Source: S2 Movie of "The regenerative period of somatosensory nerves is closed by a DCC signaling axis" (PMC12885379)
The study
The authors use a laser to cut the centrally-projecting axons of dorsal root ganglion (DRG) sensory neurons in living, anaesthetised zebrafish larvae of different ages, film what follows, and test what the surrounding glia and DCC signalling do in regeneration into the spinal cord.

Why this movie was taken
It is one of a pair of recordings at two ages (2 and 3 days post fertilization) made to compare axons and glia after axotomy. This larva was cut at 3 days; the axon of one DRG was severed. Tg(ngn1:GFP) labels DRG neurons and their axons (cyan); Tg(sox10:nls-Eos), photoconverted before imaging, labels glial nuclei (magenta). Areas bright in both channels look white. The red open circle marks the axon's growth cone, the yellow open circle the dorsal-most glial nucleus around the DRG. Single panel, maximum projection of a 40 µm confocal stack; 140 frames, 5 min apart. The clock (h:min:s) starts when axon re-extension begins, not at the cut, and ends at 11:35:00. Scale bar 10 µm.

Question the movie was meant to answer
How do the growth cone and the dorsal-most glial nucleus change position relative to the DRG over this period?

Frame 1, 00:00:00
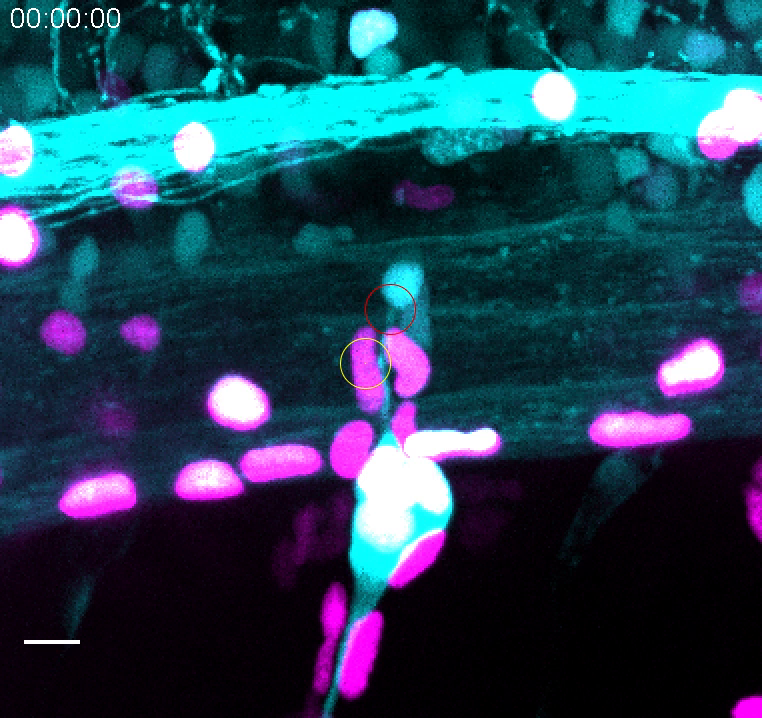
The dorsal root ganglion (DRG) relays sensation from the body to the spinal cord. Each neuron sends a peripheral axon toward the skin and a central axon dorsally to the dorsal root entry zone, where it crosses into the cord and joins the dorsal longitudinal tract. In developing zebrafish the growth cone leads and sox10-positive glia lag slightly behind it, staying outside the cord as the axon enters (PMC5397050); sox10-positive cell bodies are absent from the entry zone during pioneer entry (PMC6362287). Here the central axon was cut at 3 days, and the experiment asks whether the growth cone and the dorsal-most glial cell keep that order as regrowth proceeds.

The neuron has survived the cut and is starting to re-extend. Its ngn1:GFP-filled ganglion keeps a peripheral axon, running ventrally between glial nuclei, while a thin central axon climbs from its apex between two elongated sox10-positive nuclei. The growth cone lies roughly 23 µm above the ganglion's apex and about 10 µm dorsal to the marked nucleus, so the axon tip already leads that nucleus, though nuclei do not show how far glial processes reach. About 30 µm still separates it from the intact, brightly labelled tract, which probably carries Rohon-Beard and other DRG axons. A GFP-positive cell overlaps the tip's path, and the projection cannot show whether they touch or whether the axon has entered the cord.

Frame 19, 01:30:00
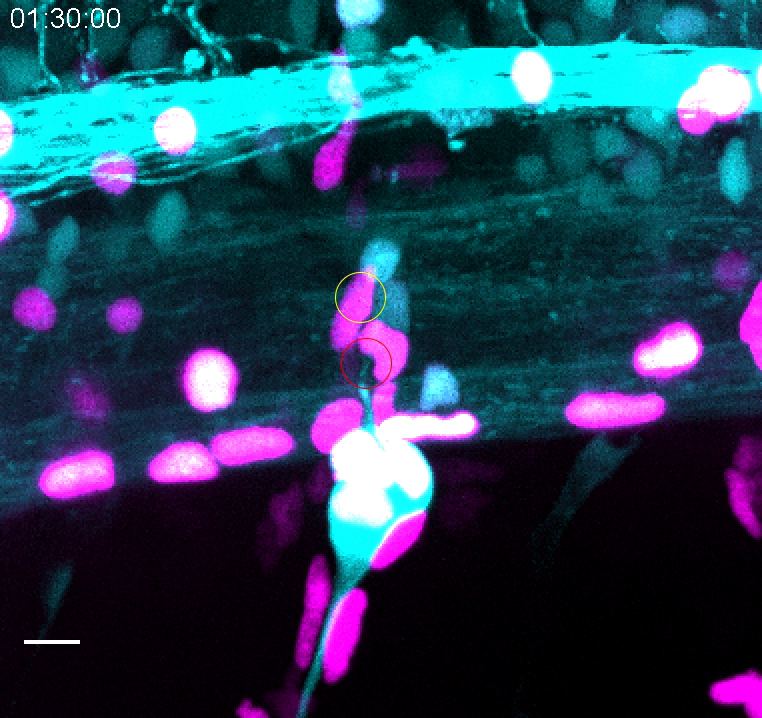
The neuron pulls its central axon back while the dorsal-most glial cell moves up, so the two exchange order. The glial cell starts first: its nucleus, about 13 µm above the ganglion's apex until 0:15, has reached about 17 µm by 0:30, while the growth cone is still near 21 µm. Between 0:30 and 0:45 the nucleus rises to about 22 µm and the growth cone drops to about 14 µm; the axon then shortens more slowly to about 10 µm by 1:15, while the nucleus stays near 21–22 µm. The earlier extension was therefore not sustained.

The axon remains continuous with the ganglion as a short stalk, which fits retraction, probably through loss of tip adhesion or cytoskeletal collapse. Breakage or thinning of the distal segment below detection could look similar. The second glial nucleus stays near the stalk and bends over its tip, perhaps as the cell squeezes or remodels in the vacated space. Because the glial cell sets off before the axon withdraws, it is not merely filling vacated space, but whether it displaces the axon cannot be told from nuclei.

Two other cells arrive. A sox10-positive cell of uncertain identity pushes its nucleus through the tract toward this region between 1:15 and 1:25, its trailing end still among the axons. A GFP-positive cell appears beside the ganglion between 1:20 and 1:25, probably from another depth.

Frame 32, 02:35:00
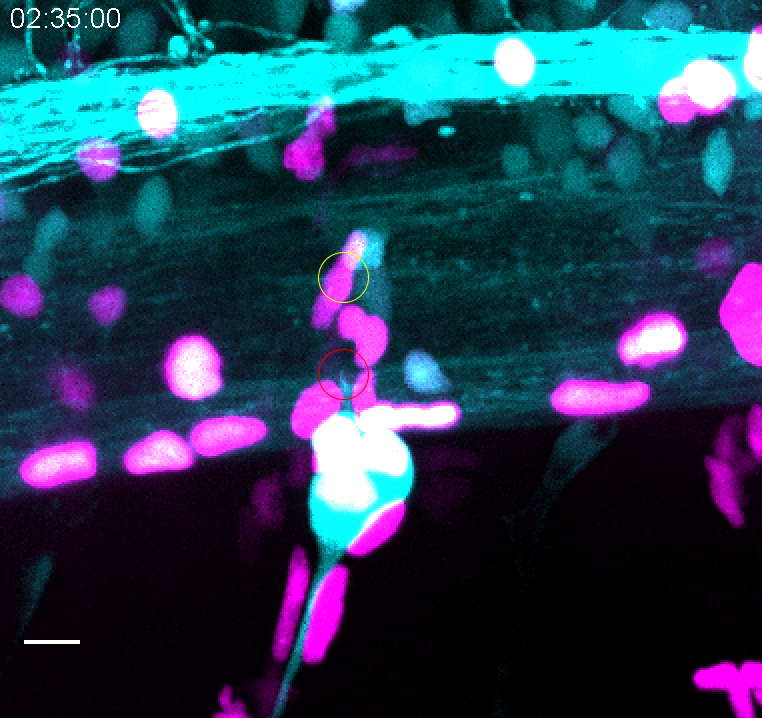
The neuron shortens its central axon a second time, after the dorsal-most glial cell has edged farther ahead. From the ganglion's apex, the growth cone stays at about 10–11 µm until roughly 2:15, then drops to about 7 µm by 2:25 and is near 6 µm at 2:35. The earlier halt was therefore a pause. Meanwhile the marked nucleus stretches and slides dorsally alongside the GFP-positive cell: its leading end climbs about 4 µm, mostly before 2:10, and a gap opens between it and the second nucleus. Its centre peaks near 25 µm at 2:15–2:25 and eases back to about 24 µm. As in the first exchange, then, glial advance comes before the axon's withdrawal, although one cell moving ahead of another does not show that it causes the loss.

The remaining stump ends in a faint fork, possibly filopodia still probing even as the shaft withdraws. The second glial nucleus straightens from its hooked shape into two joined lobes and no longer caps the tip, perhaps because a constraint beside the axon has eased.

Near the tract, the sox10-positive cell pulls its trailing nuclear end ventrally and compacts, consistent with squeezing through crowded axons.

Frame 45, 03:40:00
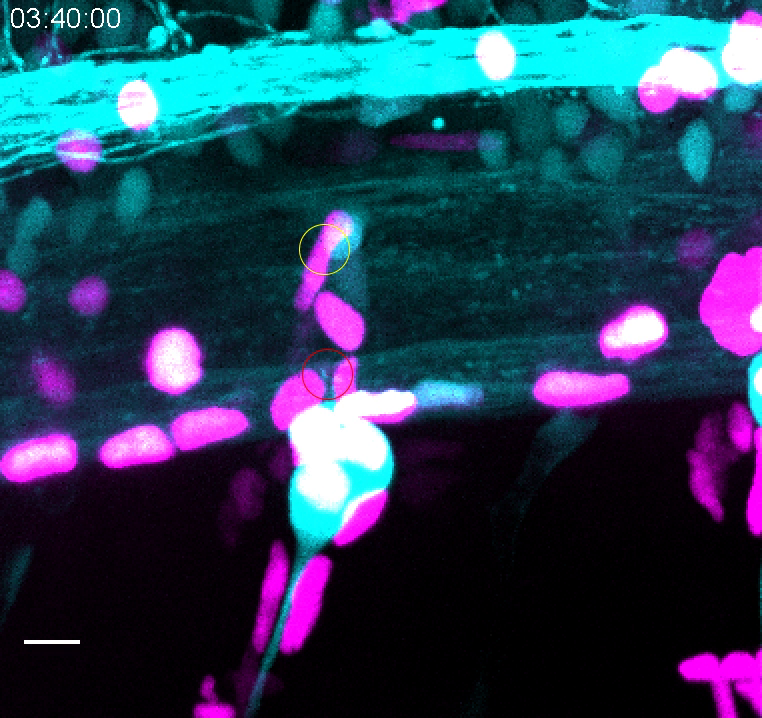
The neuron has largely stalled as a short stump, while the dorsal-most glial cell creeps farther dorsally without it. The growth cone drops to about 4 µm above the ganglion's apex by 2:45, then changes by at most about 1 µm. Its forked tip persists and changes shape, so the axon is probably still probing, but without the stable adhesion needed to advance. Two glial nuclei now flank it closely. From about 2:50 the marked nucleus rises slowly from about 23–24 to 26 µm, evidence that glial advance does not require an advancing axon. The GFP-positive cell it is sliding over shifts by only about 1 µm, so most of this rise is the glial cell's own movement. The second glial nucleus smooths into a single oval, as if squeezed less.

The sox10-positive cell near the tract has reversed: it stretches dorsally through the axons and leaves by 3:20, which suggests a brief visit. Beside the ganglion, a GFP-positive cell of uncertain identity elongates and drops into the row along the cord's ventral edge.

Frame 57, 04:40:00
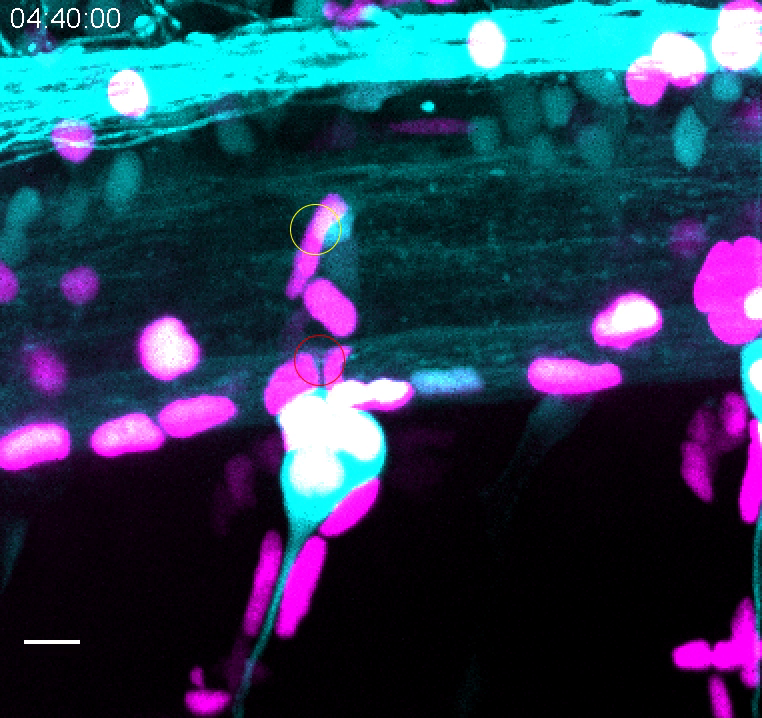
The neuron keeps its short central stump but makes no net progress: the growth cone starts a small advance, loses it, and begins again. It rises from about 4 to 6 µm above the ganglion's apex by 4:00, holds until about 4:15, falls to 3–4 µm by 4:30 and is back near 5 µm at 4:40. The thin, forked tip reaches between the two flanking glial nuclei, so motility persists while stable attachment, or microtubule entry behind the tip, probably fails. Whether the glia block or support it cannot be told from nuclei alone.

The dorsal-most glial nucleus stays at about 26–28 µm, gaining perhaps 1 µm at most, with its shape and order above the second nucleus unchanged. It follows neither the probe nor its withdrawal, so its earlier climb has nearly stopped.

At 4:00, a sox10-positive cell dorsal to the tract pushes a thin extension of its nucleus through the axons, its tip just clearing the ventral side. Five minutes later it has pulled back into the tract, and by 4:15 it is gone, a much shorter visit than the previous one.

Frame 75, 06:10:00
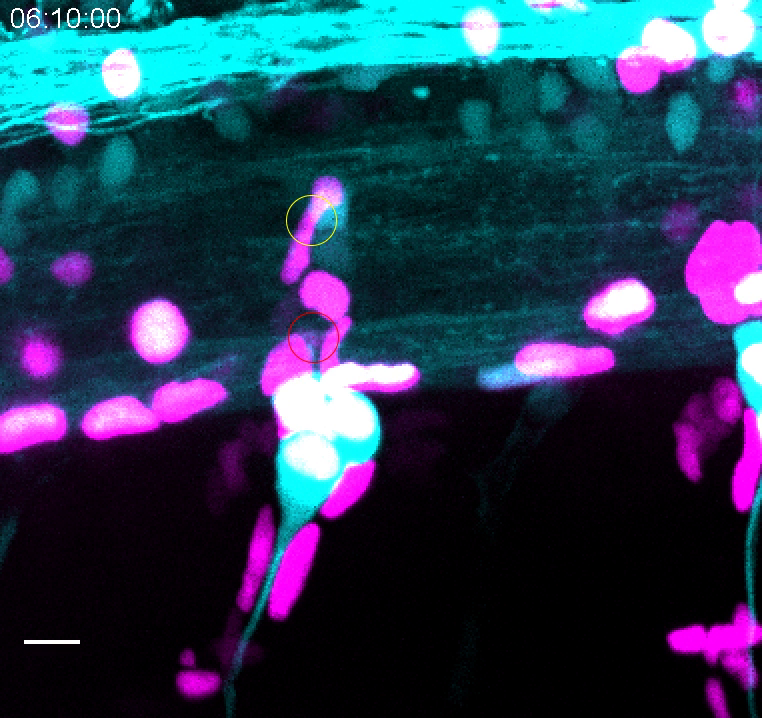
The neuron keeps its central axon as a short, motile stump, probing repeatedly without net regrowth, while the dorsal-most glial cell holds its position. The growth cone dips at 4:50, reaches about 6 µm above the ganglion's apex at 5:10, falls back to about 4–5 µm by 5:45 and ends near 6 µm. Its tip forks or fans between the flanking glial nuclei, consistent with continuing protrusion but too little lasting adhesion or cytoskeletal support to lengthen the shaft. The marked nucleus stays near 27–28 µm, so the separation persists.

One flanking nucleus stretches dorsally from about 5:10 and nearly reaches the second nucleus, which has rounded. That glial cell may be squeezing along the former axon route, but whether it guides or confines the tip remains unclear.

Along the cord's ventral edge, the GFP-positive cell moves about 10 µm away from the ganglion, mostly between 5:25 and 5:40, then comes to rest partly overlapping a sox10-positive nucleus. Local cells therefore remain able to migrate while the axon is stalled.

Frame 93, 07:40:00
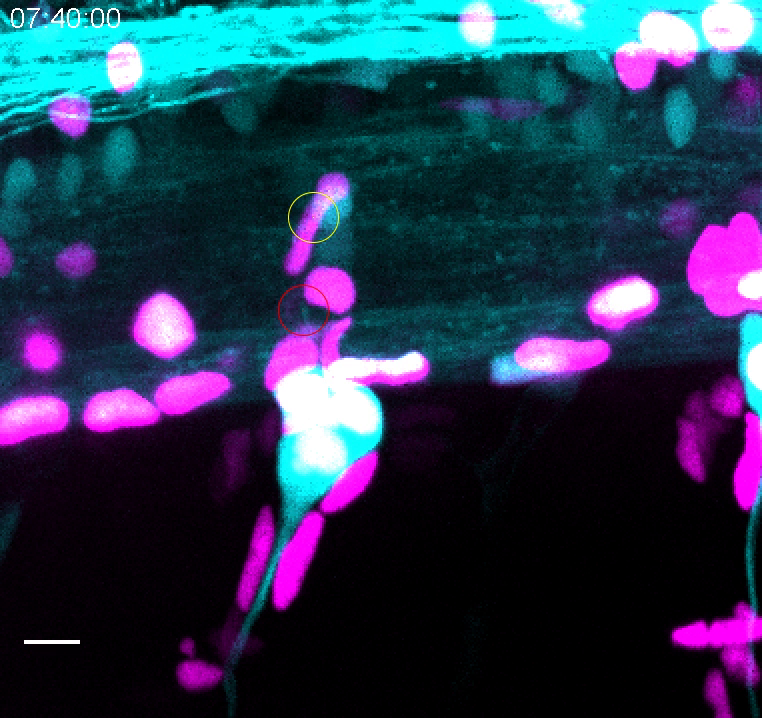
The neuron probes farther along its former route but still cannot hold the new length. Its tip stays about 6–7 µm above the ganglion's apex until 7:00, mostly as a small fan between the flanking glial nuclei, apart from a faint, brief reach to about 8 µm at 6:45. By 7:05 a faint, thin process reaches 10–11 µm, beside the rounded second nucleus. It shortens to about 8 µm at 7:25, re-extends to about 10 µm at 7:30 and stands near 9 µm at 7:40. This suggests filopodium-like exploration that microtubules have probably not consolidated into a shaft.

The dorsal-most glial nucleus stays near 26–27 µm, so the partial closing of the gap comes almost entirely from the axon. The tip passes beside the second nucleus, which therefore does not completely seal the path, though unlabelled glial processes could still limit or support it.

Just ventral to the tract, a dim, elongated sox10-positive cell runs longitudinally by tens of micrometres, then partly backtracks after 7:10. It may be an oligodendrocyte-lineage cell surveying the cord.

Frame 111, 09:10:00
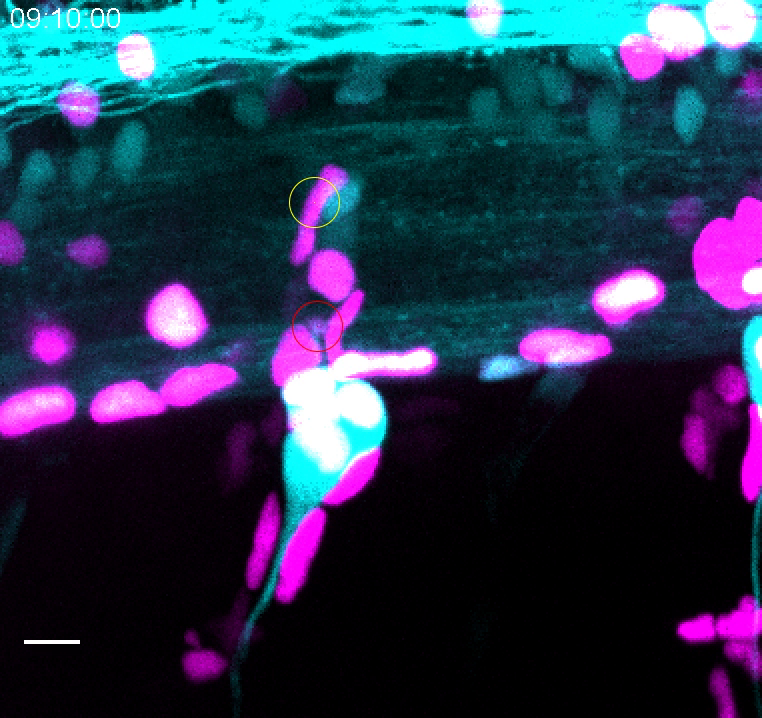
The neuron gives up its latest exploratory extension, while the glia along the former route keep moving dorsally. The growth cone is back to about 7 µm above the ganglion's apex by 7:55 and, after a slight rise to about 8 µm at 8:00–8:05, stays at 6–7 µm to 9:10. There it forms a small but clearer fan on a thin stalk: the tip is still protruding, but probably not converting protrusions into shaft.

The dorsal-most nucleus rises slowly, by about 2 µm, to about 28–29 µm. It gains this relative to both the ganglion and the tract, while the GFP-positive cell beneath it keeps its height, so the movement is the glial cell's own. The slender flanking nucleus also climbs, drawing level with the second nucleus without the axon following.

Along the cord's ventral edge, the GFP-positive cell divides: its signal condenses into an irregular body from about 8:15 and a ring-like one by 8:30, and at 8:35 two parallel plates lie about 10 µm apart, which then round into daughter nuclei. A label that stays on condensed chromosomes is nuclear, so it is more likely unconverted nls-Eos than cytoplasmic ngn1:GFP. That would make this a sox10-lineage cell, probably one that made most of its Eos after photoconversion, and shows that cells beside the stalled axon are proliferating.

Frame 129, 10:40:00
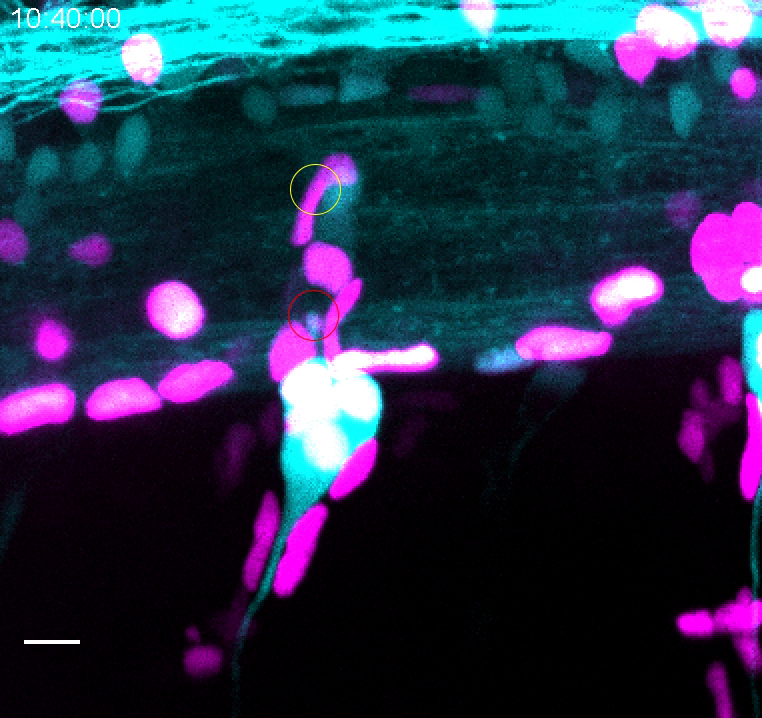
The neuron still fails to turn probing into regrowth, and the dorsal-most glial cell remains well ahead of it. The growth cone dips to about 5 µm above the ganglion's apex at 9:20–9:25, reaches about 8 µm as a faint, thin tip at 9:35–9:40, is back near 5 µm by 10:00 and ends near 8 µm. A small GFP-positive spot also appears beside the second nucleus, about 8 µm beyond the tip, from 9:35 to about 10:05. It could be the end of a process too thin to follow, or a shed axon fragment. From about 10:00 the small fan looks more like a bright, compact knob on the same thin stalk, perhaps because protrusions have collapsed and cytoplasm has gathered at the tip. The shape alone cannot distinguish a pause from a retraction bulb.

The dorsal-most nucleus rises by 1–2 µm, to about 30 µm. Its leading end now curves over the GFP-positive cell, suggesting that it follows or is deflected by that neighbour, though projection could make them appear to touch.

Just ventral to the tract, a dim sox10-positive cell elongates longitudinally; between 10:25 and 10:40 it either moves about 30 µm or is replaced in view by another. Glial-lineage motility thus continues beside a stalled axon.

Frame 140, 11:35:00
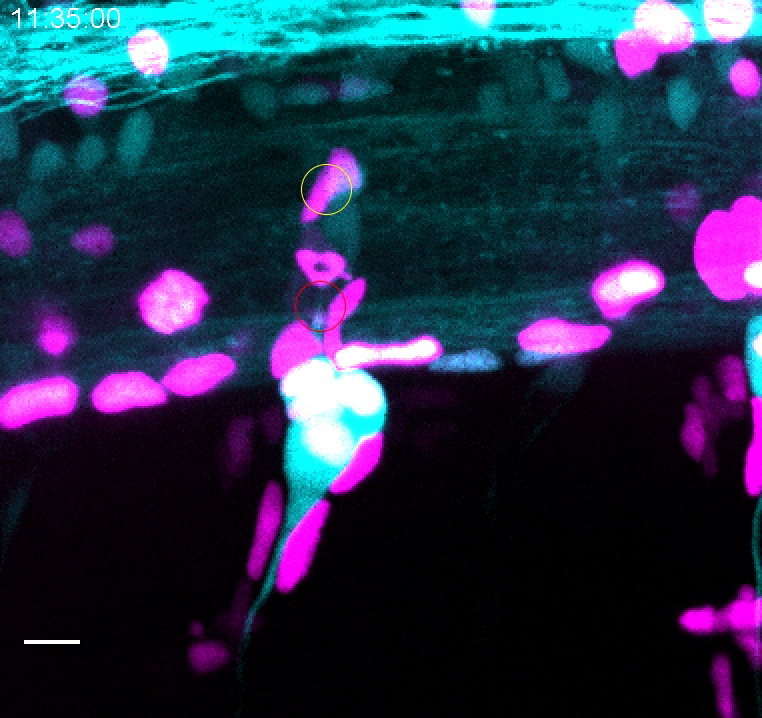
The neuron makes one more failed probe, so its earlier compact knob was not an inert retraction bulb. A faint filament grows from the knob to 12–13 µm above the ganglion's apex between 10:45 and 10:55, is still there at 11:15 and has withdrawn by 11:20; the growth cone ends near 9 µm. Protrusion persists, but the extension is probably still not consolidated by microtubules.

The dorsal-most glial nucleus stays about 30 µm up, although its trailing end shortens dorsally by about 4 µm. Over the recording, then, the axon has lost net length while this nucleus has climbed, leaving it some 20 µm ahead.

Two sox10-positive cells condense their chromatin. About 30 µm along the cord from the ganglion, the round nucleus becomes lobed at 10:55, narrows to a dense plate at 11:05–11:15, then widens into a mottled rosette. This is probably a metaphase plate turning to face the viewer; no separation is seen. The second glial nucleus on the axon's route stretches obliquely by 11:15, becomes mottled at 11:20–11:25, carries its label as a rim around a hollow centre at 11:30, and is a small ring with a stray fragment and faint haze nearby at 11:35. Entry into mitosis, with chromosomes gathering in a ring as the envelope opens, is the likelier reading. Early apoptosis can also marginate chromatin, and the movie ends too soon to decide. The stall long predates this change, which cannot explain it.

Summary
DRG neurons normally send a central axon dorsally into the spinal cord, with sox10-positive glia lagging slightly behind the growth cone in development (PMC5397050). After the cut at 3 days, this neuron survived and kept its peripheral axon, but its central axon did not sustain regrowth. At 0:00 the growth cone stood about 23 µm above the ganglion's apex, ahead of the dorsal-most glial nucleus (about 13 µm). The nucleus began climbing by 0:20; between 0:30 and 0:45 it reached about 22 µm while the axon dropped to about 14 µm, then to 10 µm by 1:15. A second retraction, mostly at 2:15–2:25, again followed glial advance and left a stump of about 4–7 µm. The tip kept forking, fanning and briefly extending (10–11 µm at 7:05–7:15, 12–13 µm around 11:00), probably without microtubules consolidating the new length. The glial nucleus crept to about 30 µm, and other sox10-positive cells migrated and divided, so the failure was not a general arrest of cell activity. Renewed retraction fits earlier work, in which control axons cut at 3 days re-extended, then withdrew without re-entering the cord, and stabilizing microtubules with Taxol often prevented this (PMC6996490). The cause here is unknown: nuclei do not reveal glial processes, and DCC was not visualised.

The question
They move in opposite net directions. Relative to the ganglion's apex, the growth cone falls from about 23 to 9 µm, while the dorsal-most glial nucleus rises from about 13 to 30 µm. The axon tip begins about 10 µm ahead and ends about 20 µm behind. Frames 00:00, 02:35 and 11:35 show this, with the exchange at 0:30–0:45. The ganglion stays a constant distance from the tract, and the GFP-positive cell on the route shifts by only 1–2 µm over most of the recording, so the nucleus's rise is almost entirely its own. The movie answers clearly for this larva, within a few micrometres. In the companion recording at 2 days the pattern is different: the axon grows up to the tract by about 9:05 on its clock while the marked glial nucleus stays at the ganglion. One larva per age does not establish an age effect, and neither position shows cause, glial process position or cord entry.

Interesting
1. At the end, two sox10-positive nuclei condense. A round one near the ganglion forms a metaphase-like plate (11:05–11:15); the second nucleus on the axon's route becomes mottled, then rim-like, then a small ring (11:20–11:35). Confidence is fairly high for mitosis in the first and moderate in the second, where apoptosis remains possible. A few more frames, a histone marker and a caspase or annexin V reporter would decide.

2. The stalled axon still probes, suggesting that actin-based protrusion outlasts shaft consolidation. Confidence is high for probing, low for mechanism. Imaging EB3 and LifeAct in single neurons, with a glial membrane marker, would test whether microtubules fail to enter or glial processes confine the tip; ablating the glial cell that moves ahead before each retraction would test its role.

3. Along the cord's ventral edge, a GFP-positive cell migrates (5:25–5:40), then divides (two plates 10 µm apart at 8:35). Its signal rides on the chromosomes, so it is probably unconverted nls-Eos in a sox10-lineage cell. Confidence is high for division, moderate for identity. Omitting ngn1:GFP, re-photoconverting it, or lineage reporters would resolve this.

